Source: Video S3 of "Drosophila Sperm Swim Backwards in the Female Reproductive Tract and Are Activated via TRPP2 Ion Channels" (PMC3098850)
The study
The authors ask how Drosophila melanogaster sperm move inside the female reproductive tract after mating, and what role Amo, the fly homolog of the ion channel TRPP2, plays in sperm movement and storage. The seminal receptacle is one of the female sperm storage organs.

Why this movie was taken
It follows a single wild type sperm in the seminal receptacle. Males carried dj-GFP, which labels sperm tails (green), and ProtB-DsRed, which labels sperm heads (magenta). They were mated to w1118 virgin females; the lower reproductive tract was dissected straight after mating and imaged live in buffered saline on a fast confocal microscope, both colours recorded simultaneously at 15 frames per second. After an opening title card there is one panel; white dotted lines accompany the label "seminal receptacle". The caption refers to one sperm, but more than one magenta spot can be in view. A clock in seconds is printed above the scale bar and reads about 3 s at the end. Scale bar 20 µm.

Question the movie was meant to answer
How does a sperm move within the seminal receptacle, and how are its head and tail arranged relative to its direction of travel?

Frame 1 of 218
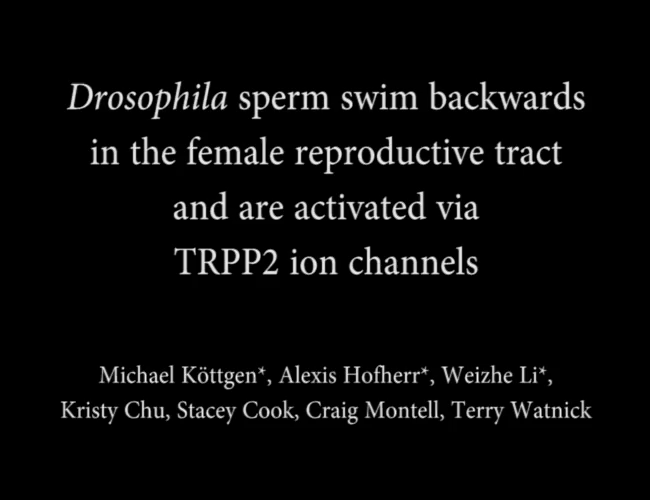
The system is a Drosophila sperm working its way through the female's seminal receptacle, a long, narrow, blind-ended tubule that opens off the uterus and stores much of the sperm she uses for fertilisation. A fly sperm is about 1.8 mm long and nearly all of it is flagellum: a motile axoneme running alongside mitochondrial derivatives, with a thin, needle-like head of only about 10 µm. Dynein motors slide the axonemal microtubules to send bending waves along the tail, and the direction of those waves sets the direction of thrust. Here dj-GFP marks the tail and ProtB-DsRed, a protamine packed with sperm DNA, marks the head, so the two ends of the force-generating cell can be told apart. In other work Amo, the fly TRPP2 channel, clusters at the tip of the sperm tail, and males lacking it are sterile because their sperm fail to reach the storage organs (PMC7802972); calcium entry through it probably tunes the beat.

No sperm is visible yet, since this frame is only the title card. It states the authors' conclusion, that sperm swim backwards and are activated through TRPP2. This wild type movie can test the first part, by showing whether tail or head leads; it cannot by itself test the channel's role.

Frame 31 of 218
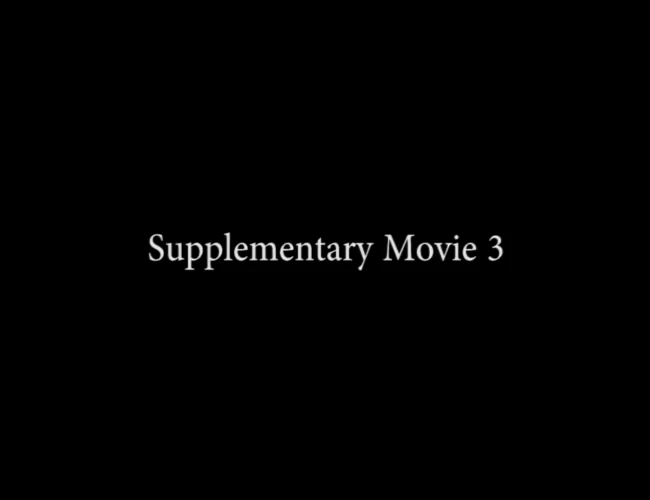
The sperm and the seminal receptacle are still out of view: this is a second title card, so the interval carries no evidence about movement, and nothing in the earlier note is strengthened or weakened.

Once the sperm appears, the useful test will be whether its ProtB-DsRed head trails or leads the dj-GFP tail as the cell travels along the receptacle. In most flagellated sperm, bends start near the head and run toward the tail tip, pushing the cell head first. A sperm that travels tail first under its own power should instead send bends from the tail tip toward the head. Drift of the whole cell in fluid, or squeezing by the receptacle's muscular wall, could also move a sperm backwards, so bending waves in the tail together with still surroundings would be needed to credit the flagellum.

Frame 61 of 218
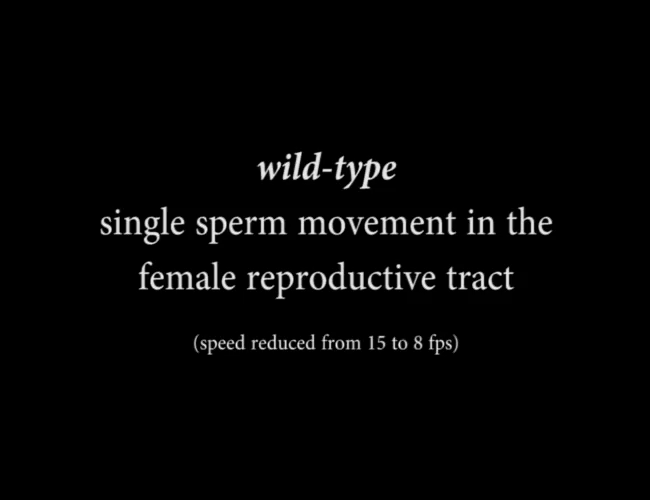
The sperm has still not come into view; this card adds only that the coming cell is wild type, with its Amo channel presumably intact, and that playback is slowed from 15 to 8 frames per second, so the sperm will really be moving almost twice as fast as it appears.

That matters for reading the flagellum. Speeds and beat rates should be taken from the printed clock, and at 15 images per second each image is about 67 ms after the last. Bends that recur faster than roughly seven times a second would be undersampled and could even seem to run the wrong way along the tail. In other work the fastest wild type fly sperm tails beat about 12–13 times a second, in the seminal vesicle and in the uterus (PMC10786823). If tails here beat that fast, they would appear to repeat only two or three times a second, with their waves running backwards. The travel of the ProtB-DsRed head relative to the dj-GFP tail will therefore be firmer evidence of which end leads than the apparent direction of the waves.

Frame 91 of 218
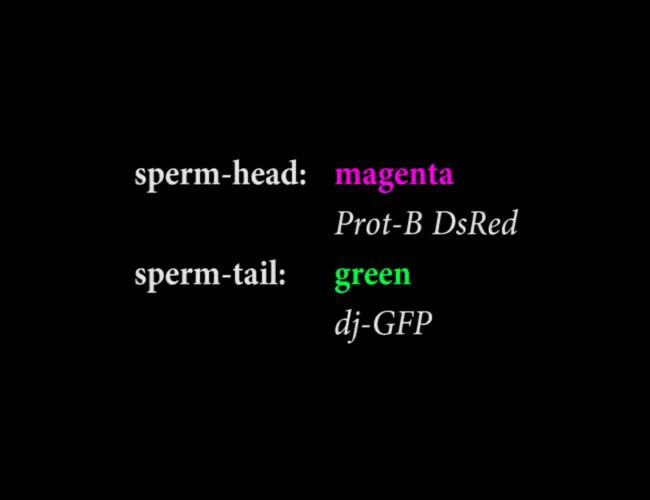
The sperm is still out of view; this card only restates the head and tail markers, so there is no new evidence about movement.

The markers do set limits on what the coming images can say. In other work, Don Juan protein lies along the mitochondrial derivatives that run beside the axoneme, so dj-GFP will trace the shape of the flagellum without showing the dynein motors at work. Protamine B replaces most histones as the sperm nucleus condenses, so ProtB-DsRed marks the compact nucleus and gives one point to follow. Neither marker reports calcium or Amo activity, so channel opening cannot be read from their brightness. Because both were recorded simultaneously, a head seen behind its tail would be a real arrangement, not a lag between exposures. With a tail about 1.8 mm long, probably only the part near the head will be visible.

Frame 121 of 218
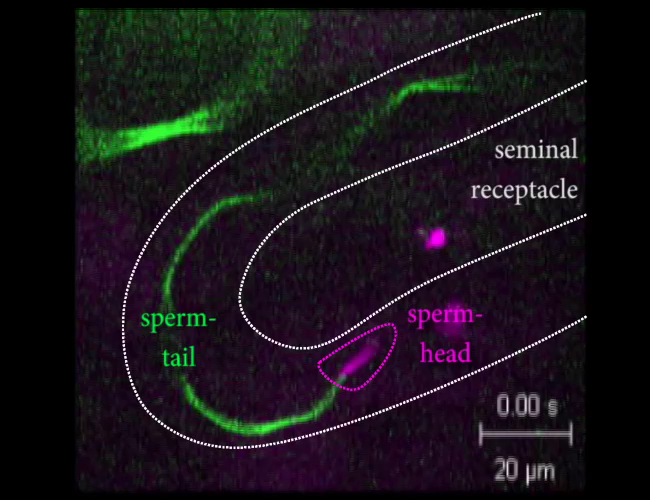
The wild type sperm is now in view, threaded through a hairpin bend of the seminal receptacle. Its ProtB-DsRed head lies in one arm, and its dj-GFP tail leaves the head toward the bend, follows the curve and probably continues into the other arm, where another stretch is in focus. Even if these pieces are one tail, the roughly 150 µm traced is under a tenth of a fly sperm's length, so much of the motor is out of sight. Gaps probably mark where the flagellum leaves the optical section.

The receptacle, outlined here at roughly 17–25 µm wide, forces such a long cell to lie along the tubule, leaving two main routes. If the tail leads, the head should be drawn into the bend; if the head leads, it should move away from it. The clock reads zero, so this frame shows arrangement, not motion. The bright spot between the arms lies outside the outline and is compact and tailless, unlike the needle-shaped head. Similar spots appear in receptacles that contain no sperm, in the companion movie of amo mutant matings, so it is probably tissue autofluorescence. The thick dj-GFP bundle beyond the wall probably belongs to other sperm.

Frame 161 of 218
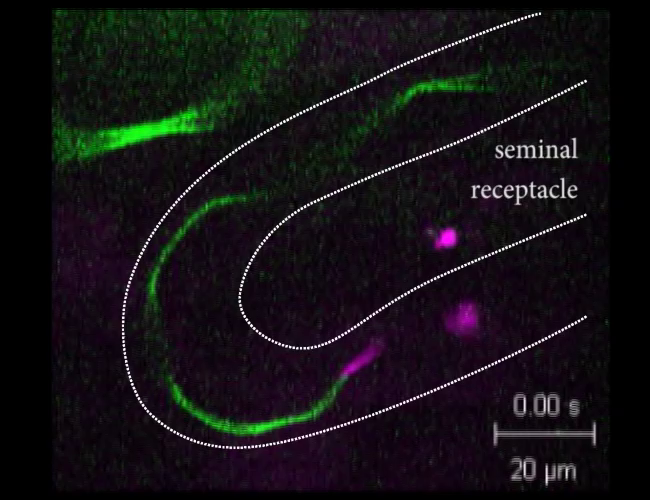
The sperm has not moved: the clock still reads zero, so this is the same instant held on screen. The tail seems closer to the outer wall of the bend only because the picture and its scale bar were stretched sideways under a fixed outline, so this is no sign of flagellar beating.

With the labels gone, the ProtB-DsRed head can be seen as a slender rod about 10 µm long, close to the known length of the condensed nucleus. The dj-GFP tail joins its bend-facing end, and its free tip points away from the bend.

A second, blurred spot in the DsRed channel is now clear in the same arm. It is blunt, roughly 5 by 7 µm, with no dj-GFP tail attached, so it resembles the spot between the arms and is probably autofluorescent receptacle tissue too, although another sperm's head seen out of focus cannot be excluded. This receptacle segment therefore need not hold a second sperm, which makes it more likely that the tail stretch in the other arm belongs to the followed cell.

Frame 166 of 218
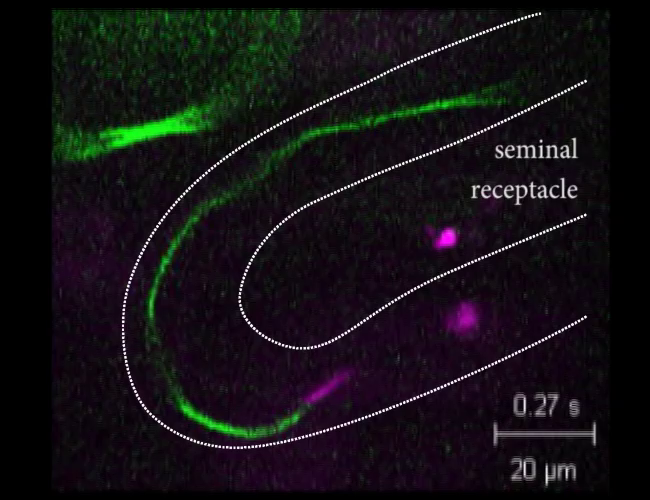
The sperm is now travelling tail first. Its ProtB-DsRed head has been drawn about 8–9 µm toward the bend in 0.27 s, roughly 30 µm/s, with its free tip trailing. The dj-GFP tail ahead of it can now be followed around the hairpin into the other arm, so both stretches very probably belong to this cell.

The two stationary spots keep their places, so the receptacle itself is neither shifting nor contracting enough to carry the cell. Being probably fixed tissue, they cannot report flow in the lumen, so passive drift is less firmly excluded; the changing bends in the tail favour pull from its own flagellum. In the far arm, a shallow bend in the tail holds its place at first, then shifts about 20 µm toward the head, at around 100 µm/s. A wave running headward would push fluid that way and drive the cell tail first, probably through dynein-driven sliding, perhaps aided by grip against the lumen wall. With one bend, changing focus and coarse sampling, straightening of the tail remains an alternative.

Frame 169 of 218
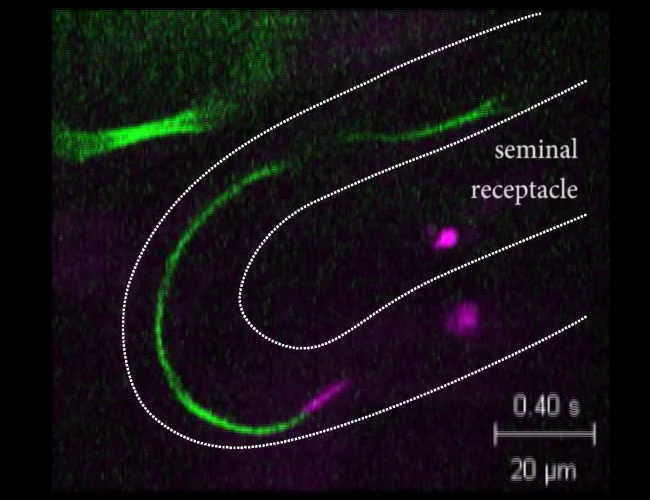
The sperm's tail-first advance has paused while its flagellum keeps beating. Over 0.13 s the ProtB-DsRed head makes almost no progress toward the bend, shifting only about 2 µm sideways toward the outer wall, so the earlier 30 µm/s is not a steady speed. Thrust probably varies through each beat, or this bending mostly pushed the tail sideways.

In the far arm, the dj-GFP tail's outward bend can no longer be traced; the hairpin now holds a smoother arc, while an opposite bend, close to the inner wall, has formed behind it. Alternating bends fit dynein activity switching between opposite sides of the axoneme and make simple straightening less likely, but losing the first bend leaves its speed and direction open. A gap between the two stretches suggests part of the tail has swung out of focus, so the beat is probably three-dimensional. The stationary spots show that the receptacle itself has not moved.

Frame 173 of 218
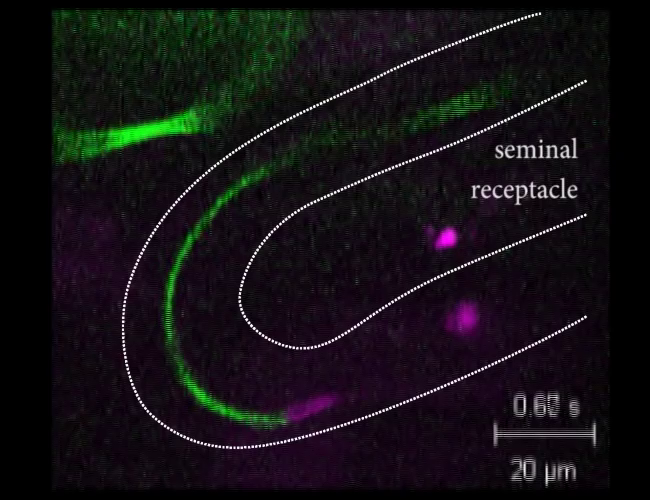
The sperm has resumed its tail-first advance, more slowly than at first. After one nearly still image, its ProtB-DsRed head slides steadily toward the bend, covering about 4 µm by 0.67 s, or roughly 15 µm/s once moving, with its free tip trailing and swinging into line with the lumen. Continued bending of the tail keeps the flagellum the likely motor.

In the hairpin, the dj-GFP tail dims and blurs over a short stretch at about 0.47 s. This weak stretch shifts headward over the next images, at perhaps 60–70 µm/s, as the part behind it sharpens again. A bend directed out of the optical section and travelling toward the head would explain that, and would fit a three-dimensional beat pushing the cell tail first. The inward bend in the far arm drifts headward more slowly and then defocuses, so the bends do not share one constant speed.

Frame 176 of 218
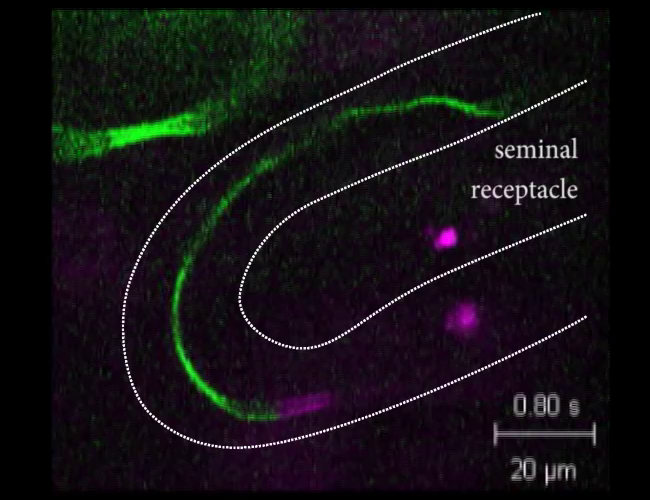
The sperm's flagellum still appears to pass bends toward the head, although they yield little advance until the last image. The ProtB-DsRed head hardly moves between 0.67 and 0.73 s, then slips about 1–1.5 µm toward the bend by 0.80 s, free tip still trailing. Its progress is therefore stepwise, probably because thrust varies through the beat or drag from the wall briefly holds the cell.

In the hairpin, the defocused stretch of dj-GFP tail moves up against the head, and the sharp part behind it advances about 18 µm in 0.13 s, faster than my earlier estimate. Another faint stretch appears farther back, as expected if successive bends leave the optical section. In the far arm a fresh outward bend stands by 0.73 s, about half a second after the similar one near 0.2–0.27 s. Taken literally that is about 2 beats per second, but a tail beating 13 times a second, as fly sperm do in the uterus in other work (PMC10786823), would show the same apparent repeat at this sampling, with its waves seeming to run backwards. Neither the beat rate nor the wave direction can be settled from these bends.

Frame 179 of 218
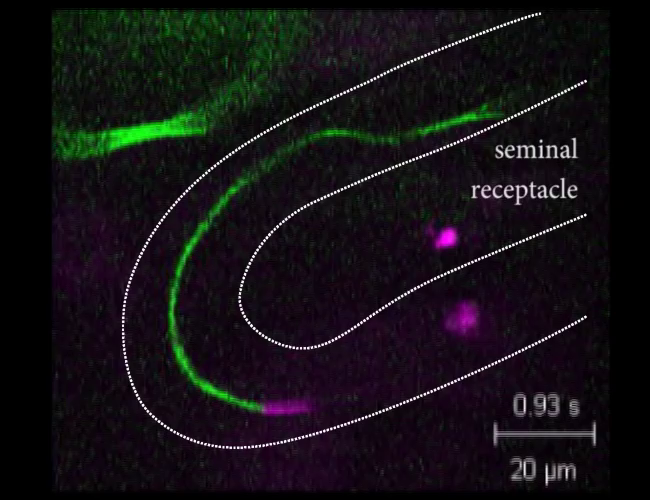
The sperm makes one of its better tail-first advances here. Its ProtB-DsRed head slides about 3–4 µm toward the bend in 0.13 s, roughly 27 µm/s and close to the opening speed. The blurred stretch of tail beside the head has cleared, and the head has swung level and sharpened, as if the bend I was following has reached the head end and passed off. Thrust may peak as such a bend completes its run.

In the far arm, the dj-GFP tail swings about 5 µm from the outer toward the inner side between two successive images, then almost holds its shape. Measured along the lumen, the outward crest now lies only about 8 µm nearer the head, and it may have grown from a slight shoulder already there, so this is not a reliable wave speed. So fast a swing is easier to square with a beat of many cycles per second than with two. The tail is nearly continuous around the hairpin, supporting a single cell.

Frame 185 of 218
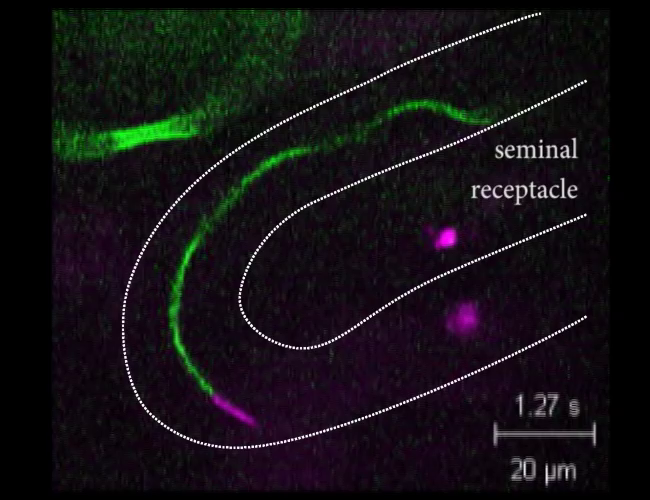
The sperm is now making its longest sustained tail-first run. Its ProtB-DsRed head moves about 10 µm in 0.33 s, near 30 µm/s, advancing at every time step. The head also tilts to follow the tail into the hairpin, with its free tip trailing toward the outer wall. A run this even shows that pauses need not accompany every beat.

In the far arm, the old outward bend flattens into the hairpin arc while the inward bend behind it drifts headward and fades. A new outward bend rises behind them by about 1.2 s, then deepens almost in place. Because the dj-GFP tail is probably sliding past it away from the head, a bend fixed in the lumen would still travel headward along the flagellum, as expected with little slip against the wall or fluid. The alternative is stroboscopic: a beat close to 15 per second, or a multiple of it, would be caught at nearly the same phase in every image and look almost stationary. The roughly 0.4 s between successive outward bends is therefore not a safe measure of the beat.

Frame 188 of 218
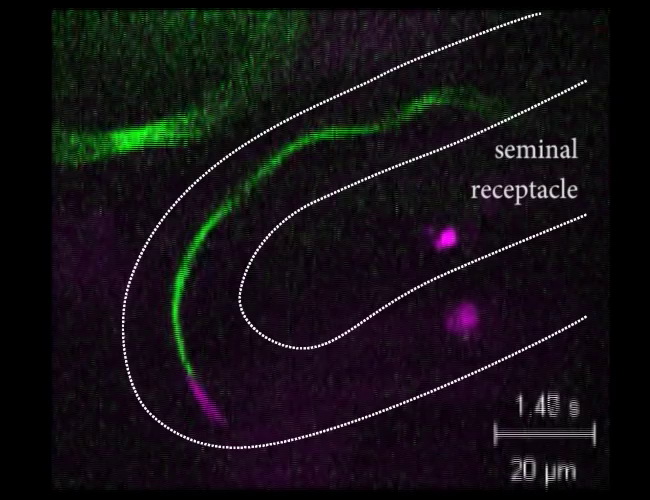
The sperm keeps running tail first, and the visible flagellum could now be towed as much as it beats. Its ProtB-DsRed head moves about 5 µm farther into the hairpin by 1.4 s, roughly 30–45 µm/s, advancing at every step. The head steepens to follow the curving dj-GFP tail, with its free tip trailing.

The bends do not run headward through the lumen here. The outward crest in the far arm drifts about 4 µm away from the head, and the faint, defocused stretch in the hairpin moves about 8 µm the same way, both roughly matching the cell's advance. Bends carried along with the tail would suggest that part of the pull comes from the long flagellum out of view. Undersampling is an equally good explanation: a tail beating near the imaging rate would show slowly drifting bends in any direction, so towing is only a guess.

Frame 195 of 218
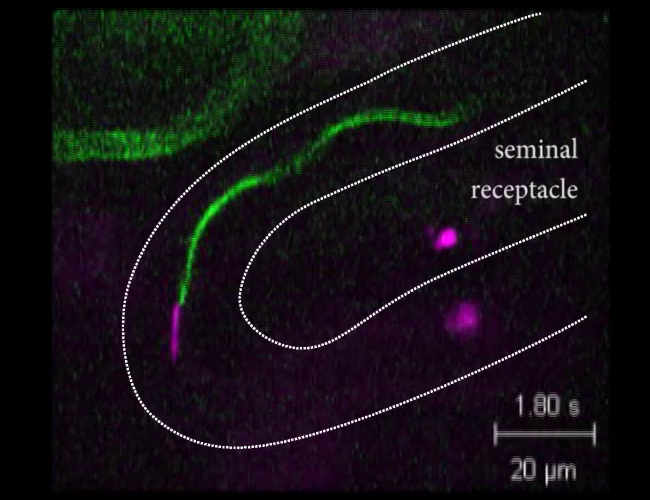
The sperm is making its fastest tail-first run yet. Its ProtB-DsRed head slides about 18 µm through the hairpin by 1.80 s, and its speed climbs from about 35–40 µm/s to about 60 µm/s without easing. The head turns to lie along the path the tail has just vacated, free tip trailing, so it is pulled in line like a passive load.

Until 1.73 s, the cell advances about 14 µm while the defocused stretch of dj-GFP tail shifts about 8 µm and the outward crest behind it only about 4–5 µm in the same direction. The bends therefore lag the flagellum, slipping headward along it at perhaps 20–30 µm/s, rather than riding fixed to it. That weakens simple towing, although bends sampled near the beat rate could drift like this for no mechanical reason. By 1.80 s the far-arm tail has swung toward the inner wall, and a single outward crest stands between the places of the previous two. It could be the older crest moved on or the later one moved headward; one image cannot decide.

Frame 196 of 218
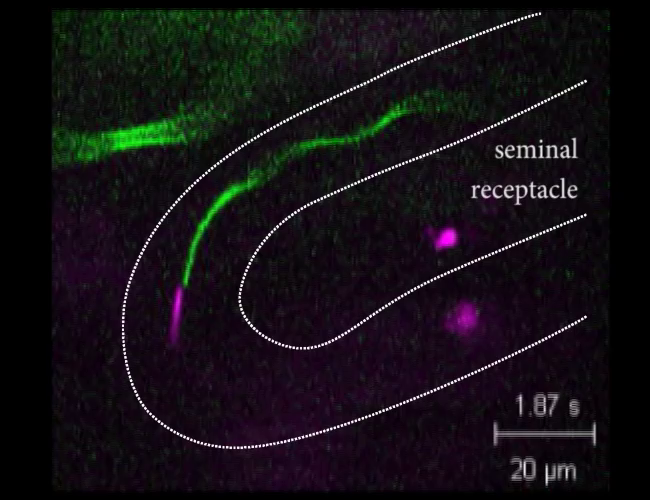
The sperm keeps accelerating in its tail-first run, and bends in its visible flagellum may be travelling the other way, toward the head. In one 67 ms step the ProtB-DsRed head advances about 4.5 µm, near 65–70 µm/s and its highest speed so far, with its free tip trailing.

The defocused stretch of dj-GFP tail shifts about 5 µm headward in the lumen, or roughly 10 µm along the tail itself. In the far arm the single outward crest is replaced by two, one about 12 µm nearer the head and one about 10 µm farther away. That is close to half the spacing between bends, so the crest could have moved either way and its direction is undecided. The defocused stretch favours a headward wave, and therefore local beating that adds to the pull, but over one step a new out-of-focus stretch could have replaced the old one.

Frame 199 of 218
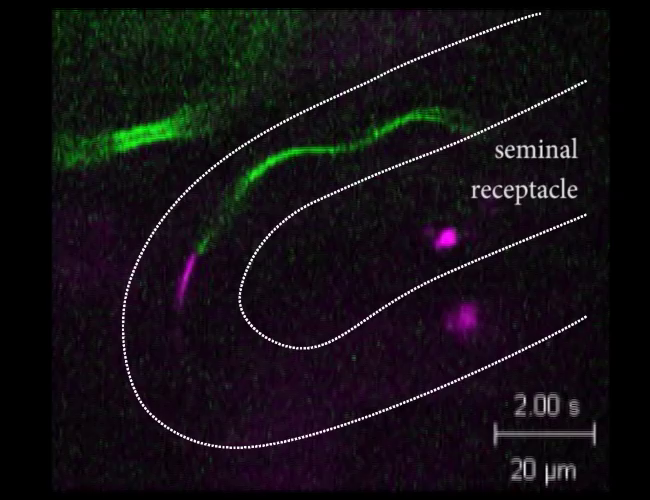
The sperm holds its fast tail-first run, and its visible flagellum again appears to pass bends toward the head. The ProtB-DsRed head advances about 7 µm in 0.13 s, near 55 µm/s and a little below its peak. It tilts to follow the tail out of the hairpin toward the far arm, free tip trailing.

The defocused stretch of dj-GFP tail, some 30 µm from the head at 1.87 s, now lies just ahead of it, most of the change coming in a single step. The outward shoulder behind it has shifted headward by about 5 µm in the lumen. Allowing for the cell's own advance, that shoulder travels roughly 100 µm/s along the tail if it is the same bend. This is consistent with a headward wave pushing the cell tail first. The second outward crest and the faint stretch before it hardly move in the lumen, however, so the bends do not behave as one train, and with a beat probably close to the sampling rate their identity and direction remain uncertain.

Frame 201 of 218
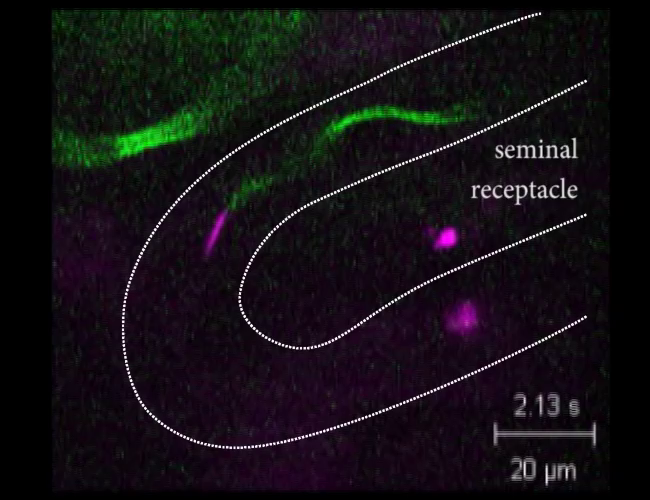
The sperm accelerates to its fastest tail-first run so far. Its ProtB-DsRed head covers about 11 µm in 0.13 s, between 80 and 90 µm/s, and follows the dj-GFP tail out of the hairpin with its free tip trailing. The receptacle's stationary spots do not move, so the wall is not carrying the cell; the flagellum is the likely source of the extra speed, although nothing here marks the fluid directly.

In the far arm, the tail's outward crest gives way to an inward dip by 2.07 s, and an outward crest stands near that place again by 2.13 s. So rapid a reversal shows that bends can change within one 67 ms step, so a beat of 2–3 per second is too slow here. It cannot distinguish about 7 beats per second from faster rates such as the 12–13 measured in fly sperm elsewhere (PMC10786823). The higher speed may reflect faster beating. The defocused stretch closes on the head, which would fit a headward wave, but with reversals this quick bend identity and direction are not recoverable, whereas the head's tail-first travel is clear.

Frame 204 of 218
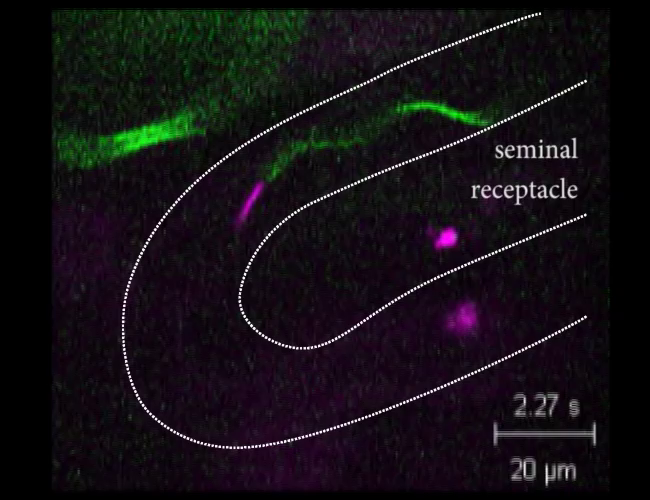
The sperm continues its tail-first run into the far arm of the receptacle, easing slightly to about 70–75 µm/s as its ProtB-DsRed head advances 9–10 µm in 0.13 s. The head lies in line behind the dj-GFP tail with its free tip trailing, so its own flagellum remains the likely motor.

The tail ahead of it changes shape quickly again: by 2.20 s the outward crest has shifted slightly headward and the tail beyond it lies nearer the inner wall, and by 2.27 s another outward crest occupies that region. The older crest may have become the faint shoulder just ahead of the head, about 20–25 µm from the new crest, which would be a headward wave. The 2.20 s crest, however, lies about halfway between the two crests seen at 2.27 s, so a shift away from the head fits as well. That again places the beat at or above about 7 per second and leaves wave direction open.

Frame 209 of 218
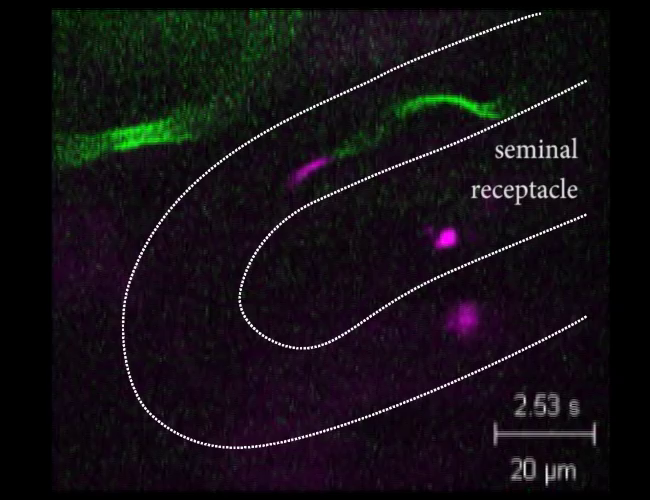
The sperm keeps running tail first into the far arm, slowing to about 50–55 µm/s. Its ProtB-DsRed head advances roughly 14 µm in 0.27 s, with no pause. The head swings from steeply tilted to nearly parallel with the arm, its free tip trailing and slightly curved, as expected of a slender nucleus drawn along the tail's path.

Until 2.40 s, the dj-GFP tail's outward crest shifts about 4–5 µm headward in the lumen while the head moves up to meet it. The gap shrinks from about 33 to 20 µm, an apparent wave of roughly 95 µm/s along the tail. By 2.53 s a crest lies farther from the head again: either the bend has begun moving with the cell, or another has replaced it.

The image-to-image reversals have stopped. Beating may have slowed along with the sperm, but a small change in a beat near the imaging rate would also turn flickering bends into slowly drifting ones.

